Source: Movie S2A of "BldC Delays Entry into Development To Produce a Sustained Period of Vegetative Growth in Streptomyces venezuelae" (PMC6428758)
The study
The authors delete bldC, which encodes a 68-residue DNA-binding protein, in the filamentous, spore-forming bacterium S. venezuelae, and ask what the protein does in the life cycle, using electron microscopy, time-lapse imaging, ChIP-seq and RNA-seq. This species can sporulate in liquid culture, so its whole life cycle can be filmed.

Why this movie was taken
It shows the bldC deletion mutant growing in liquid MYM medium in a microfluidic system; companion movies show the wild type and the complemented mutant. The strain carries an FtsZ-YPet fusion expressed from the native ftsZ promoter, which marks cell division sites, but this file is the DIC (transmitted light) channel only, so no fluorescence is seen; the YFP channel is a separate movie (S2B). Single panel, greyscale, one image every 30 min (DIC exposure 150 ms), 45 frames. The clock at bottom left, apparently in hours:minutes, runs from 01:00 to 23:00. No scale bar is visible in the frames.

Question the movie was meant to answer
How do cells lacking BldC grow and change in form over about a day in liquid culture, and when do any changes occur?

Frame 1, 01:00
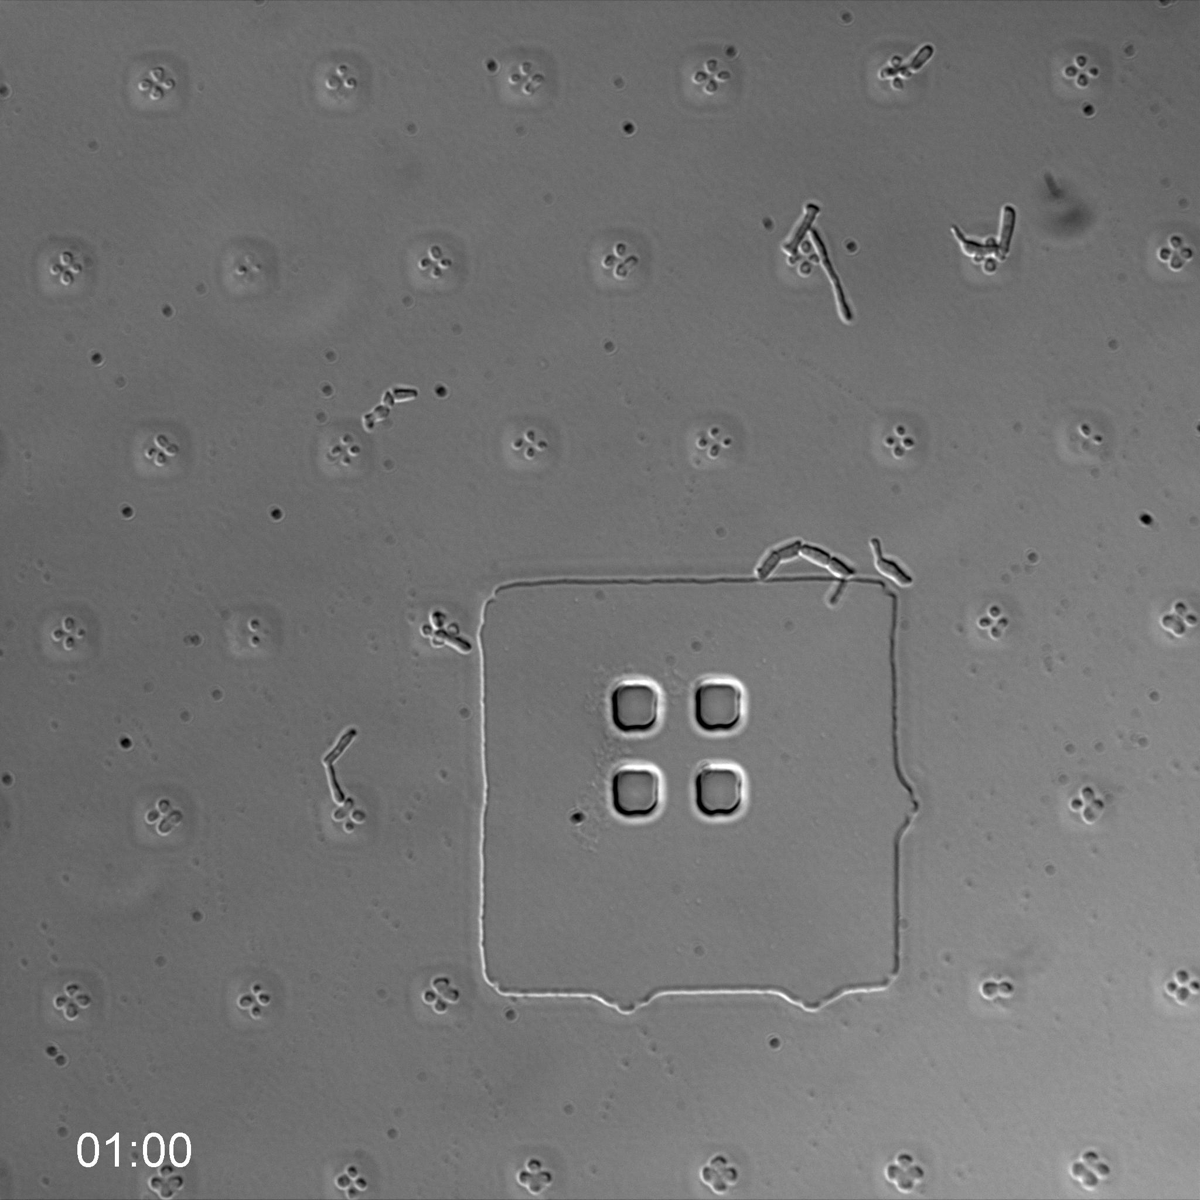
Streptomyces venezuelae normally germinates from a spore into filaments that extend at their tips, where the polar protein DivIVA recruits cell-wall synthesis, and that branch into a mycelium. Occasional cross-walls leave vegetative hyphae as long, multigenomic compartments. Later, known regulators including BldD and the Whi proteins shift the filaments into sporulation: growth stops and ladders of FtsZ rings cut the hyphae into chains of spores. Deleting bldC removes one DNA-binding protein from this network, so the movie asks whether growth proceeds normally and whether, and when, the filaments differentiate. DIC shows cell shape and some cross-walls, but not FtsZ.

At 01:00 the mutant is a sparse inoculum at the start of outgrowth. Most cells are short, thick rods, single or in small chains; the four-to-five-segment chain at the edge of the central square is divided by clear constrictions. These rods are two to three times as long as the oval spores that start the companion wild-type recording, so they are probably products of the mutant's own irregular division rather than normal spores, though one frame cannot settle their origin. The single cell beside the chain already carries a thinner germ tube. The longest filament, near the upper right, lies beside a rod rather than growing from it and is probably a separate short hypha. No branched mycelium has formed yet. The square and repeated clover-like clusters belong to the microfluidic chamber, not the bacteria.

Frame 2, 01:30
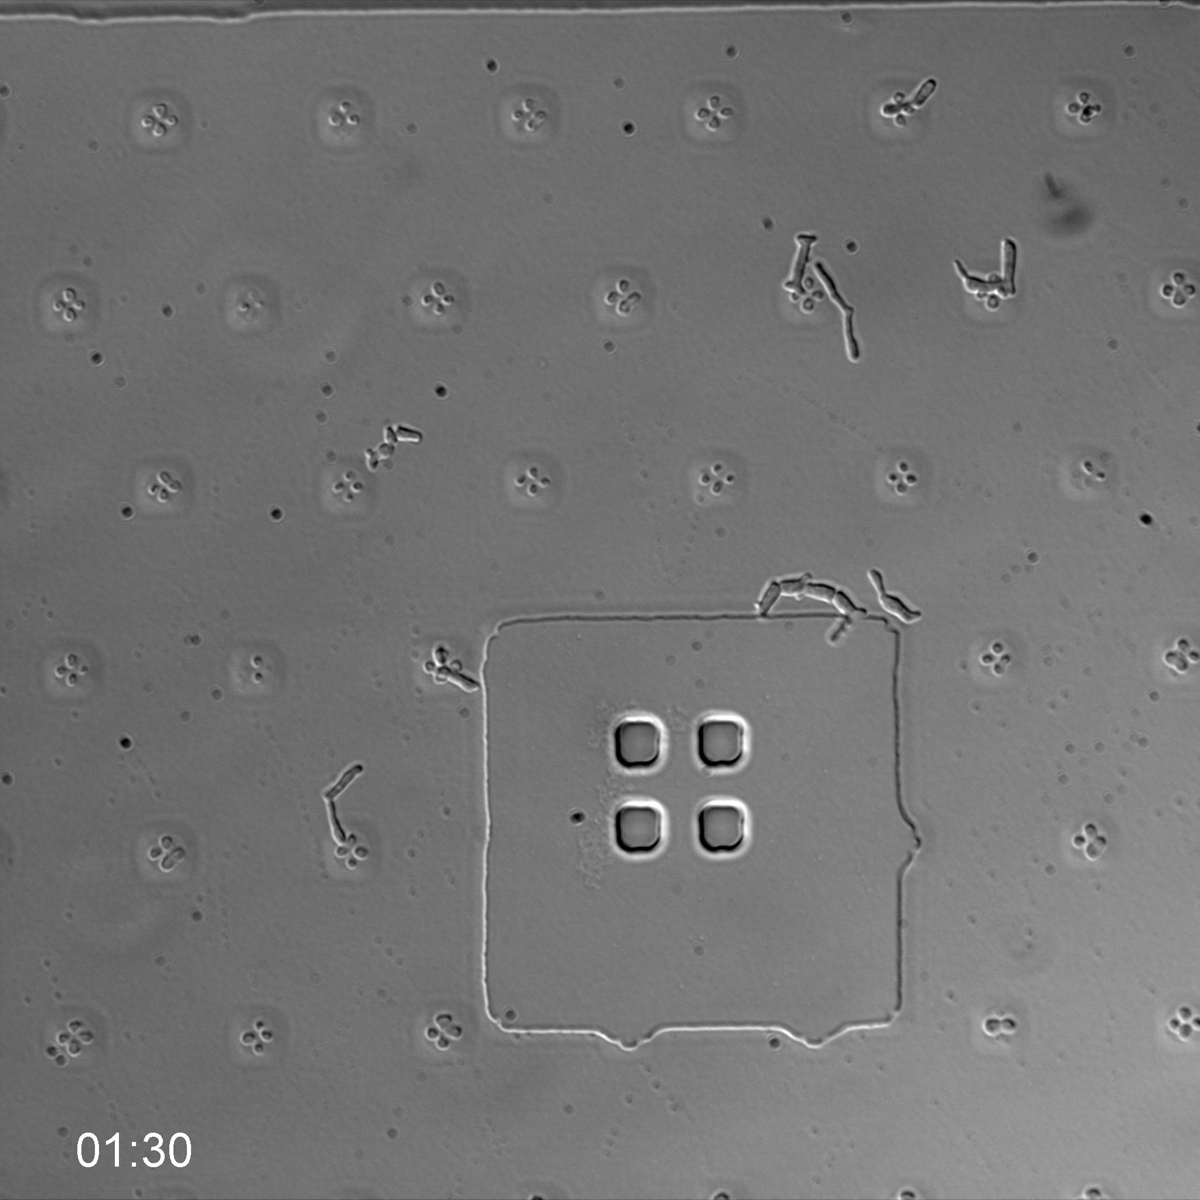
The mutant cells are establishing new growth zones: small, narrow tips are emerging from several of the thick segments, so loss of BldC does not stop outgrowth from starting. In the chain beside the central square, a bud appears near the joint between two middle segments and short extensions appear at the chain's ends. The neighbouring single cell has lengthened into a thinner tip, and the rod near the upper right has a broadened, forked-looking end. Probably DivIVA is gathering at these sites and directing local wall synthesis, as it does in other Streptomyces. Several segments of one chain budding separately suggests that each is a living compartment with its own chromosomes.

Division machinery is active from the start: in the companion FtsZ-YPet recording of this same field, a sharp ring already crosses the outgrowth at one end of the chain. Growth is still slight and uneven. The longest filament gained little length but bent sharply midway, so it is probably two jointed cells.

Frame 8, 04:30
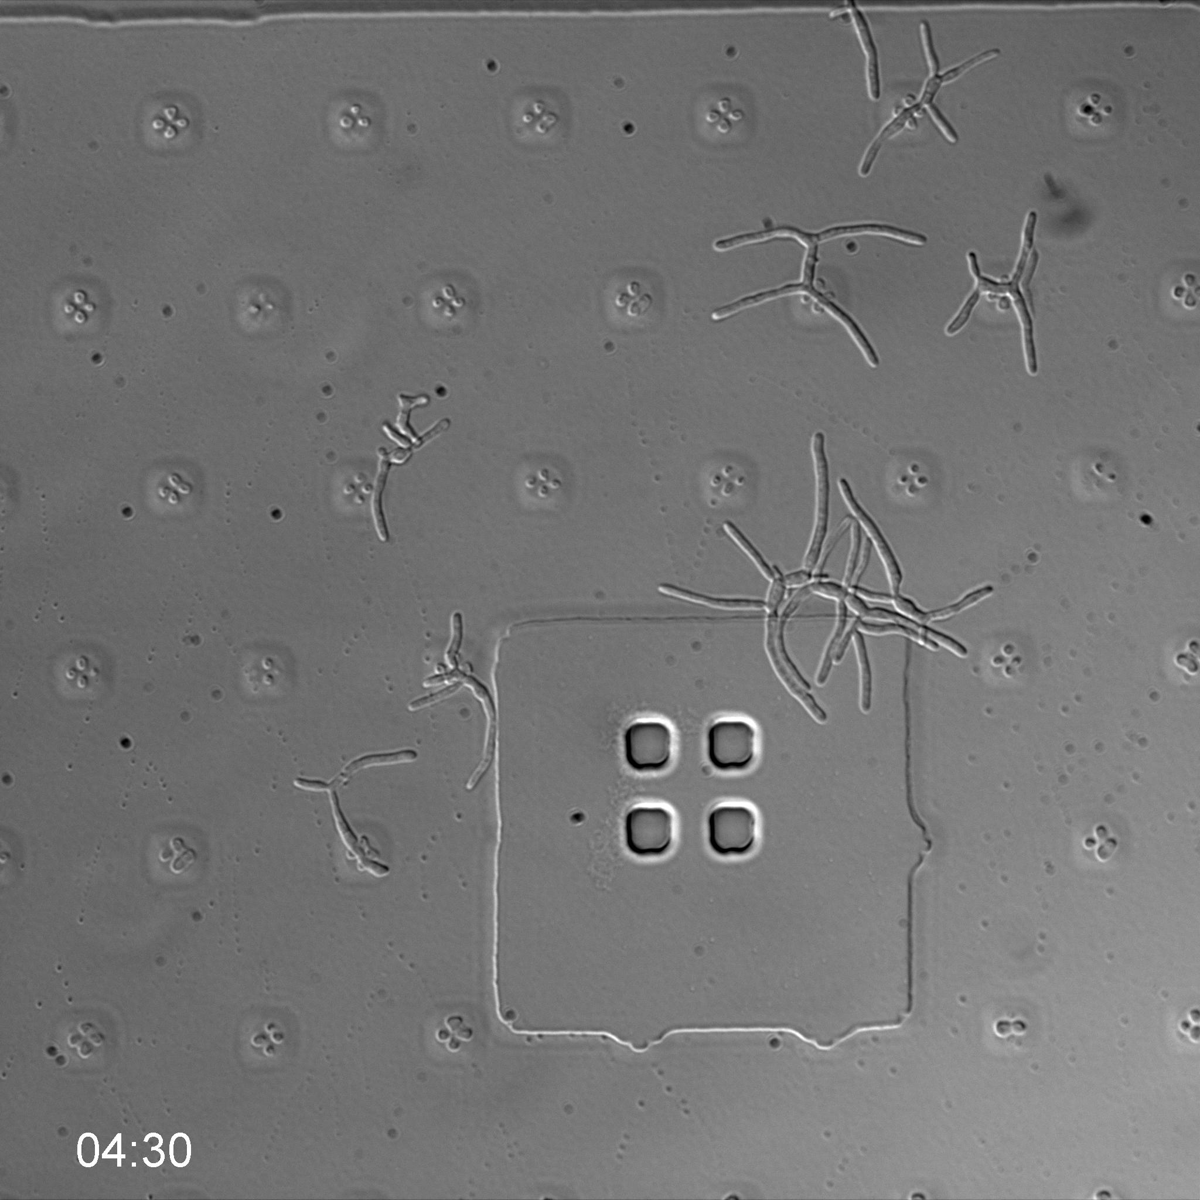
The mutant has moved from budding to sustained tip growth, so BldC is not required for germ-tube outgrowth. Buds become distinct by about 02:30, then lengthen steadily into smooth hyphae. The rod with the broadened end shows where growth occurs: it now carries two hyphae at each end, each about twice its own length, while the original body has barely lengthened. That fits wall synthesis confined to new tips, probably led by DivIVA, with paired growth zones near each old pole. In the chain beside the central square, most segments have sent out hyphae that now cross those of the neighbouring cell, strengthening the view that they are separate living compartments. The small cluster farther from the square has grown less.

Smooth outlines do not mean undivided hyphae. In the companion FtsZ-YPet recording of this field, most new hyphae already carry several rings by 04:30, about four times as many per hyphal length as in the wild type at this hour, where rings are sparse. Without BldC, division therefore begins while the first tips are still growing. The two-ended rod and a cell above it are exceptions, with almost no FtsZ-YPet signal, for unknown reasons. The long, bent filament swung away from its rod by 02:30 and was gone by 03:00, probably carried off by flow.

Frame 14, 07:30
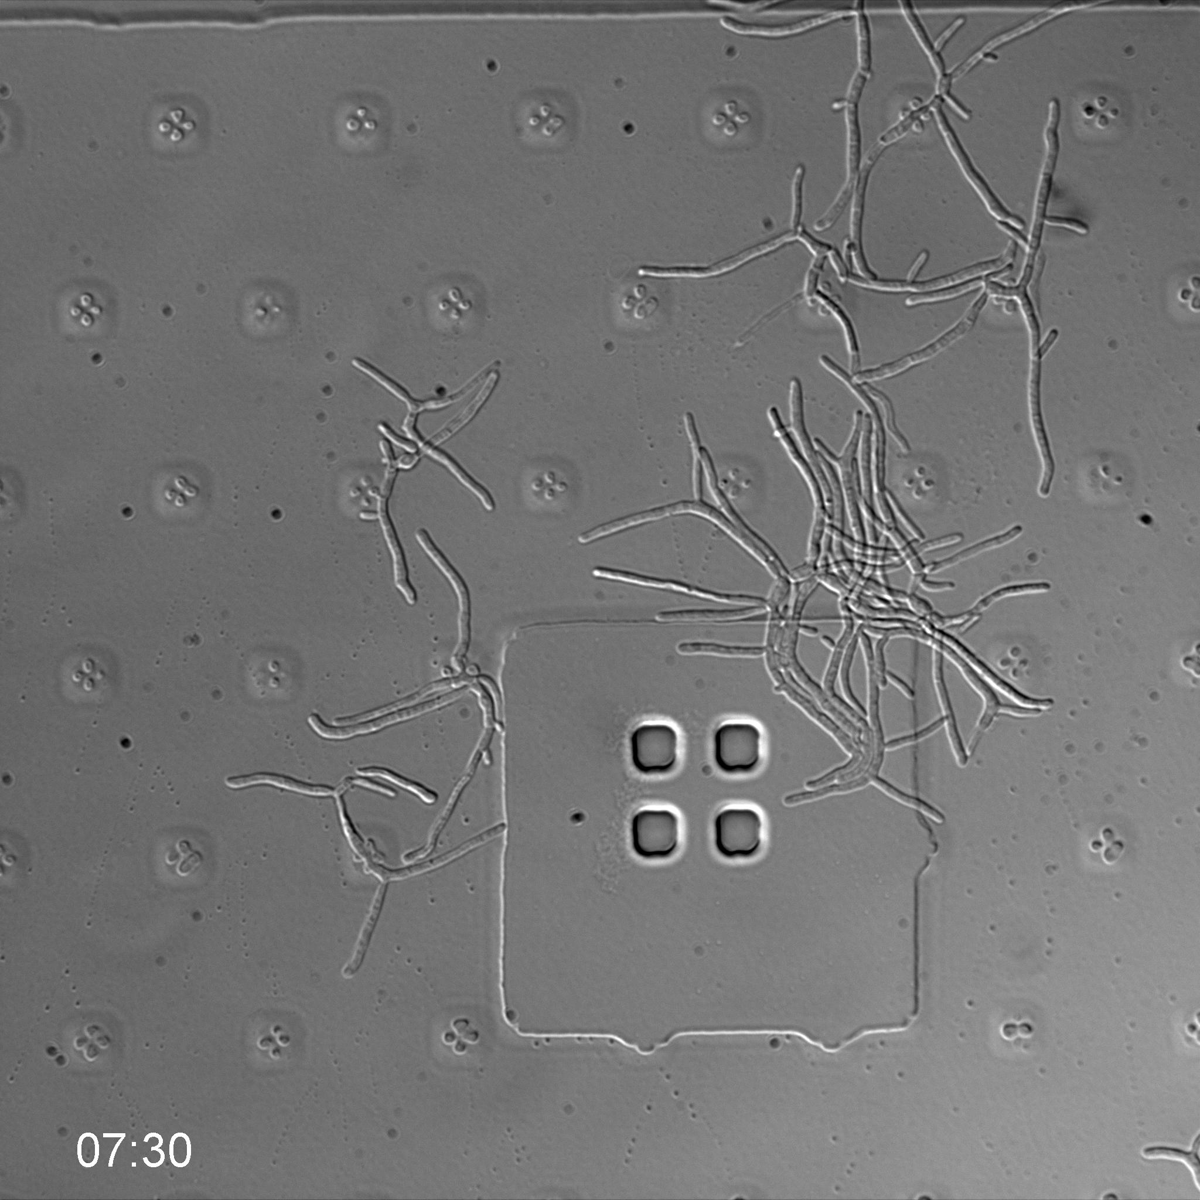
The mutant is now multiplying its growing tips, turning simple outgrowths into young branched mycelia. Existing hyphae keep extending: in the four-armed cell farthest from the central square, the two long arms have more than doubled. From about 05:30-06:00, side buds also appear well behind the tips and become straight lateral branches within an hour or two. In Streptomyces, tip DivIVA clusters leave small pieces behind that later seed branches, and that probably happens here. Each tip is slow, however, gaining only two to three hyphal widths per half hour, at least four times less than a wild-type hypha tracked over the same hours in its own recording. The colonies are therefore compact.

One arm of the neighbouring four-armed cell is an exception: by 05:30 it became thin and faint, probably by lysis or lost turgor, although tilting out of focus could look similar.

The hyphae are not purely vegetative inside. Faint cross-lines show in some older hyphae, and the companion FtsZ-YPet recording has rings about one and a half hyphal widths apart in the four-armed cell, close to the spacing of later wild-type sporulation ladders. At 07:30 the wild type has only scattered rings. Other work places BldC among repressors that sustain vegetative growth [PMC5859096], so premature sporulation septation during growth fits best, though crowded cross-walls remain possible.

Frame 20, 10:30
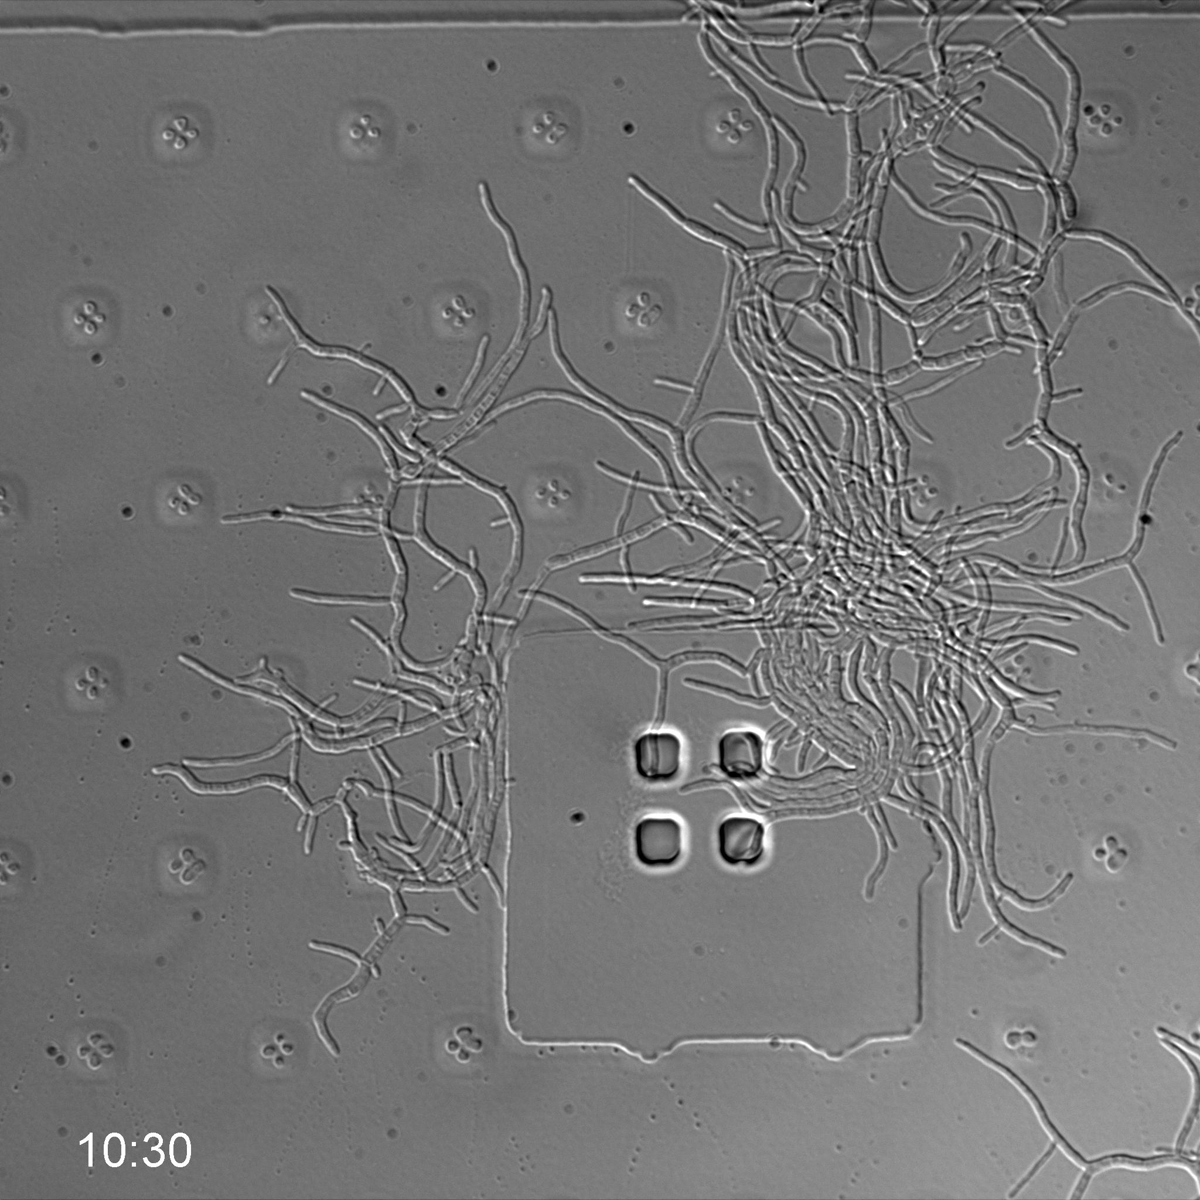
The mutant mycelia are expanding and dividing at the same time. New lateral branches and extending tips fill the space between the separate colonies, which now overlap as a network. Beside the central square, hyphae have multiplied along the older curved bundle into a dense, multilayered mat, consistent with nearly every older compartment seeding new tips.

Not all tips take part. Two straight hyphae pointing out from that bundle have hardly lengthened since 07:30, while the forked hypha just beyond them has grown far outward. They have probably lost tip activity, though why cannot be told here.

By 10:30 many older hyphae, notably in the cluster farthest from the square and in the arm below the lower colony, are crossed by closely spaced lines. The companion FtsZ-YPet recording shows bright, closely spaced rings in these hyphae, so the lines are very probably division septa rather than uneven cytoplasm. The younger tips and side branches carry few rings, which puts division behind the growing ends. The wild type at this hour has its first ladders in only a few hyphae, evenly spaced. In the mutant, rings have been widespread since 04:30, so septation is premature; whether these septa will make spores is still open, since no rounded spore chains are visible.

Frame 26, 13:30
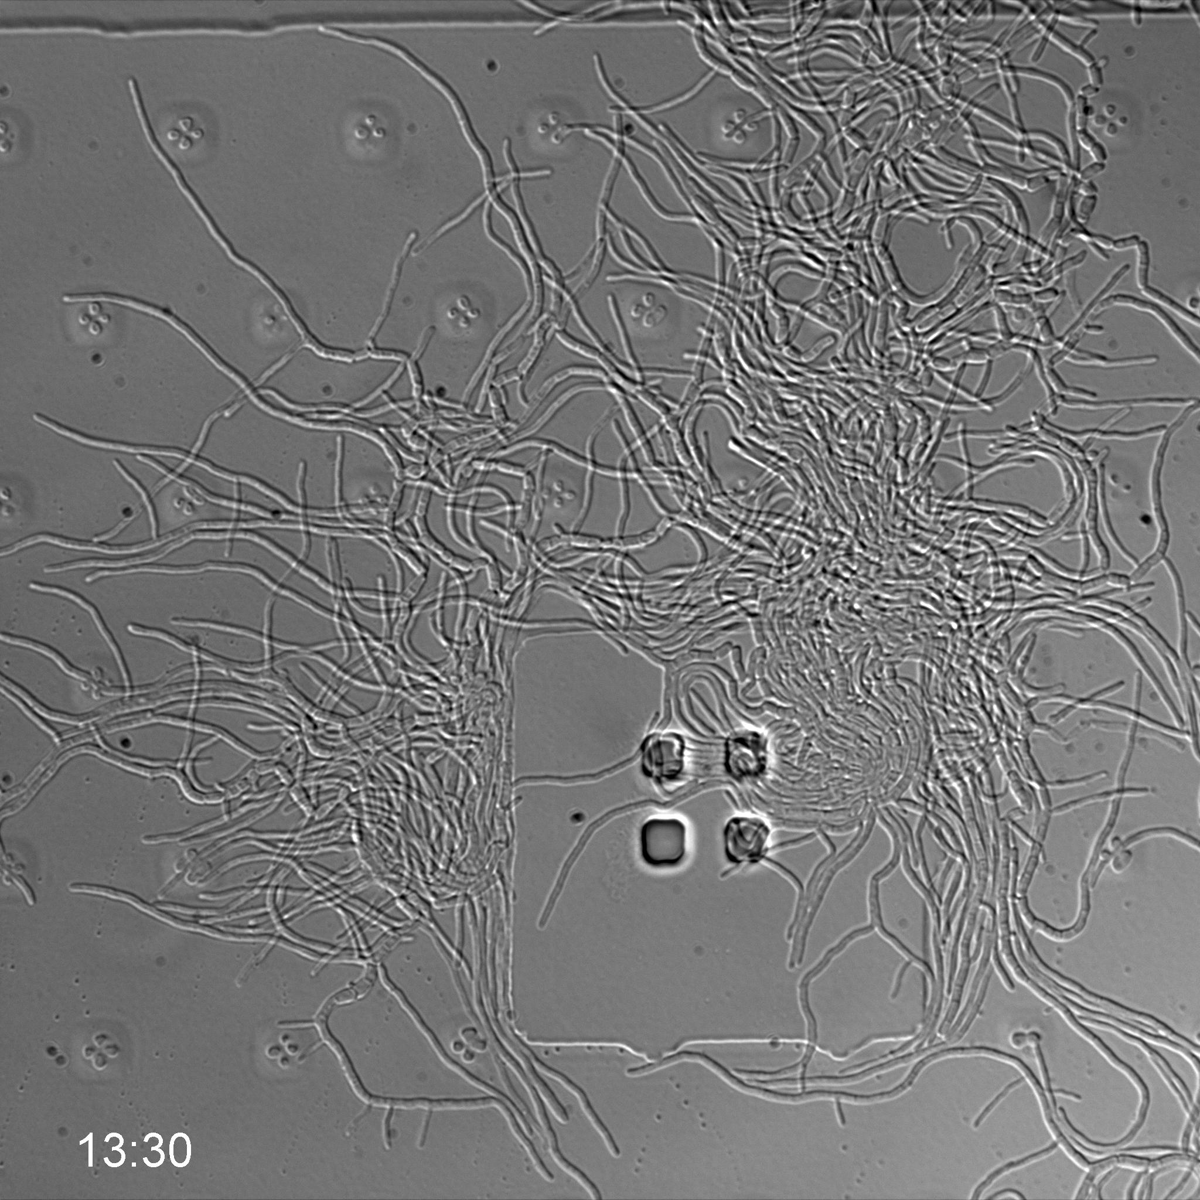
The mutant now grows at its edge while it comes apart in its older parts. Leading tips keep advancing into open medium through 13:30, the longest from the cluster farthest from the square by about four hyphal widths per half hour, and new branches behind them make the interiors denser. Beside the central square, hyphae have packed into a nearly continuous, swirled mat. Next to its pillars some buckle into loops, probably because trapped tips keep elongating and push back on older, anchored filaments.

Jointing starts in the oldest hyphae. In the cluster farthest from the square, a straight, cross-banded hypha is intact at 11:00 and sharply bent by 11:30; its neighbours then kink too. So sudden a bend, in a hypha already crossed by septa, suggests that a septum has begun to split and acts as a hinge. By 13:30 the right edge of the upper network is a zigzag chain of short, thick rods.

The arm below the lower colony shows both processes in one hypha: its cross-banded part persists while the hypha beyond it has lengthened severalfold and put out side branches. The companion FtsZ-YPet recording marks rings in those bands, so continued tip growth does not rule out sporulation-type division behind it. In the wild type, by contrast, ladders are known to follow the end of hyphal growth [PMC8748795].

